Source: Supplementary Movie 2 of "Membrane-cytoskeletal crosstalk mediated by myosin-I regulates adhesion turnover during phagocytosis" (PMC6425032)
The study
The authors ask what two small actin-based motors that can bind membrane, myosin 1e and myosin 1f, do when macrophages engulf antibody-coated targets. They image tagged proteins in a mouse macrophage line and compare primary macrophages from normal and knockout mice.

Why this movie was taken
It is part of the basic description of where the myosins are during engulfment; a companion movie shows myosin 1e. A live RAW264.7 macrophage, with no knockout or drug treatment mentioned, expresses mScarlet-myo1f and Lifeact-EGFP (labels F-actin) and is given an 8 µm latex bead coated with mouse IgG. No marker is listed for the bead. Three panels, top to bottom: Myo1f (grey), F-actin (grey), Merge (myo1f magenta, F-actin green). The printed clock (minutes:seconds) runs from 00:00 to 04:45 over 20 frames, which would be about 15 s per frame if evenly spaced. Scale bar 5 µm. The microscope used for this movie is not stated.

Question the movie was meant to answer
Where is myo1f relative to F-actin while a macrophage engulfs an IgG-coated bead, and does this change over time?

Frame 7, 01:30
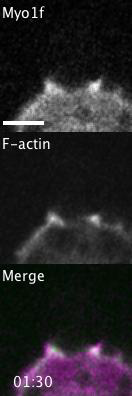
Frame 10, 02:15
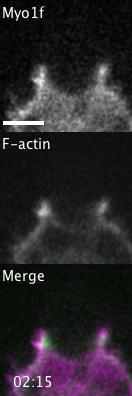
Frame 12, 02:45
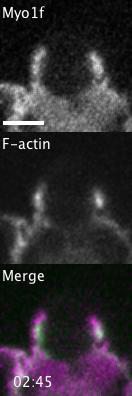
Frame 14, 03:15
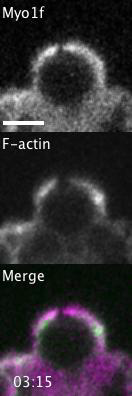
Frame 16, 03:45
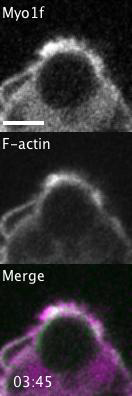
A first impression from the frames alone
Myo1f reaches the leading membrane well ahead of the densest F-actin. Frames: from 02:15 myo1f caps both arm tips beyond peak F-actin. At 03:15 the middle arm's tip is rich in myo1f almost 5 µm beyond peak F-actin, with dim F-actin tapering to about 1-1.5 µm from the tip. Established: class 1 myosins bind acidic membrane lipids through the tail and actin through the head. Inference: tip lipids or sparse new filaments could hold the motor there, and the fastest part of the cup need not be its densest actin. Myo1f pointing outward on opposite arms argues against one fixed channel shift. Stage lag between sequential channels and the weak dynamic range of Lifeact remain alternatives.

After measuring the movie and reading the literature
Motor protein leads actin at cup edge
In one macrophage closing around a bead, the membrane-binding motor myosin 1f reaches the tips of both closing arms about a micrometre ahead of the dense actin, which the paper itself reports; the one very large gap, on one arm in one frame, is measured back to an actin clump that the tip outran.

What could not be tested comes first: this movie has no membrane marker, no known channel order and no mutant, so the reason that myosin 1f sits at the tip is untested. All live counts are from one cell and one bead.

A macrophage engulfing an antibody-coated bead pushes out two arms, as seen in section. The first reader noted that myosin 1f, a motor that binds membrane and actin, reaches the tips ahead of the densest F-actin. The pixels agree. On 2 of 2 arms, in 3 of 3 frames from 02:30 to 03:00, the half-maximum edge of myo1f leads by 0.63-1.40 µm. At 03:15 the middle arm has peaks 4.35 µm apart (3.79-4.92 µm over bead-centre choices), but the other arm's edge leads by only 0.28 µm.

The large number is one arm in one frame. From 03:00 to 03:30 the dense actin clump sits at 17 to 20 degrees on the bead, while the myo1f edge moves from 56 to 95 degrees in one frame. The tip outran a clump. Myo1f is also bright beside the clump, 190 against 211 near the tip, so it coats the arm and is not a cap. By 03:30 actin peaks stand beside those of myo1f; by 04:15 actin outshines myo1f at the crown.

Artefacts do not explain the order. Shifting actin by 1.8 px keeps the 02:45-03:00 leads at 1.0-1.6 µm. On the sinking cup the two channels show no consistent offset, limiting lag to about 1.5 s (inference). Extra membrane at the tip is not excluded, although myo1g in another cell outlines the cell and misses the cup. Actin plumes are discrete around the rim, so one section may exaggerate the gap.

It repeats in part: in Movie 1, myo1e leads on one flank and not on the other; Movie 10 shows a myo1f-rich rim by eye.

The finding is the authors' own. The movie is titled "Myo1f leads actin polymerization during phagocytic cup closure"; the text says so; Supplementary Fig. 1d marks this frame, and 1a,c show it with phalloidin; Fig. 3h draws a myosin line at the rim ahead of actin plumes. Dictyostelium myosin-IB at the border of the cup is an older parallel. What is left is a distance and one outrun clump. The result is real, ordinary for this paper and in print.

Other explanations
1. Plain membrane or folded membrane at the tip (about 10-15% as main cause). For: no membrane marker in this movie. Against: myo1f in the thin arm is 209 v cytosol 87; in the one cell shown in Supplementary Fig. 5d, myo1g, another class 1 myosin, outlines the cell but not the cup where myo1f is bright. That is weak, since myo1g may be excluded.

2. Sequential-channel lag (about 5% as main cause; small contribution possible). For: the right tip moves 2.7 µm in 15 s; Methods name a single-EMCCD confocal and no channel order. Against: on the sinking closed cup (about 10 px per frame) outer edges differ by +0.94, -0.24, -1.05 px, no consistent sign, so lag is at most about 1.5 s or 0.3 µm (inference; each marker has its own edge). Lag of that size could account for the left arm at 03:15, not for 1.2-1.4 µm. The fixed cell is free of it.

3. Channel misregistration (under 3%). For: correlation gives a 0.3-1.9 px sideways offset, and it varies. Against: correcting it keeps 02:45-03:00 half-maximum leads at 1.0-1.6 µm.

4. Lifeact dynamic range (likely contributes to size, not order). For: actin is measurable to about 90 degrees. Against: phalloidin image shows the order.

5. Out-of-plane actin: plumes are discrete around the rim in lattice light sheet, so a single section can pass between them and exaggerate the 03:15 gap. Not excluded.

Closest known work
Nearest: PMC6425032 (source, opened): same cell, same frame, same claim. Left over: only the distance along the contour and the outrun clump on one arm.

PMC2851664 (opened): Dictyostelium myosin-IB enriched close to the membrane at the very border of the protruding cup and at the front of actin waves. Same arrangement for a class 1 myosin; different organism and isoform.

PMC8585483 (opened): myo1e/f at tips of actin teeth; its introduction cites earlier work on myosin-I at the cup rim; teeth move forward with the cup. Differs: deformable beads, no lead distance.

PMC13142426 (opened): myo1e/f on the bead-facing surface of the actin ring and podosome tips; teeth slightly behind the leading edge. Differs: fixed cells for myosin position, no live lead.

PMC3863413 (search result only): myosin 1E moves to tips of active lamellipodia. PMC3991602 (search result only): myosin IB needs membrane- and actin-binding tail sites to join actin waves.

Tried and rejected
Rejected as main causes: channel offset, channel lag, clipping. The automatic bead fit hit its radius bound, so centres were set by hand; a 3 px change of centre keeps the result, though the clump angle then ranges over 11-27 degrees. The clump angle rose from 4 to 17 degrees between 02:45 and 03:00, so "stays put" on the bead holds only for 03:00-03:30. 02:15 not measurable with this contour. Edge values from 03:30 on dropped, no gap left. At 03:30 and 03:45 myo1f also lies 3.1 and 2.1 px outside actin at the crown, away from the bead, and 0.95 px inside it at 04:00. Movie 1 profiled at coarse resolution on one bead only.

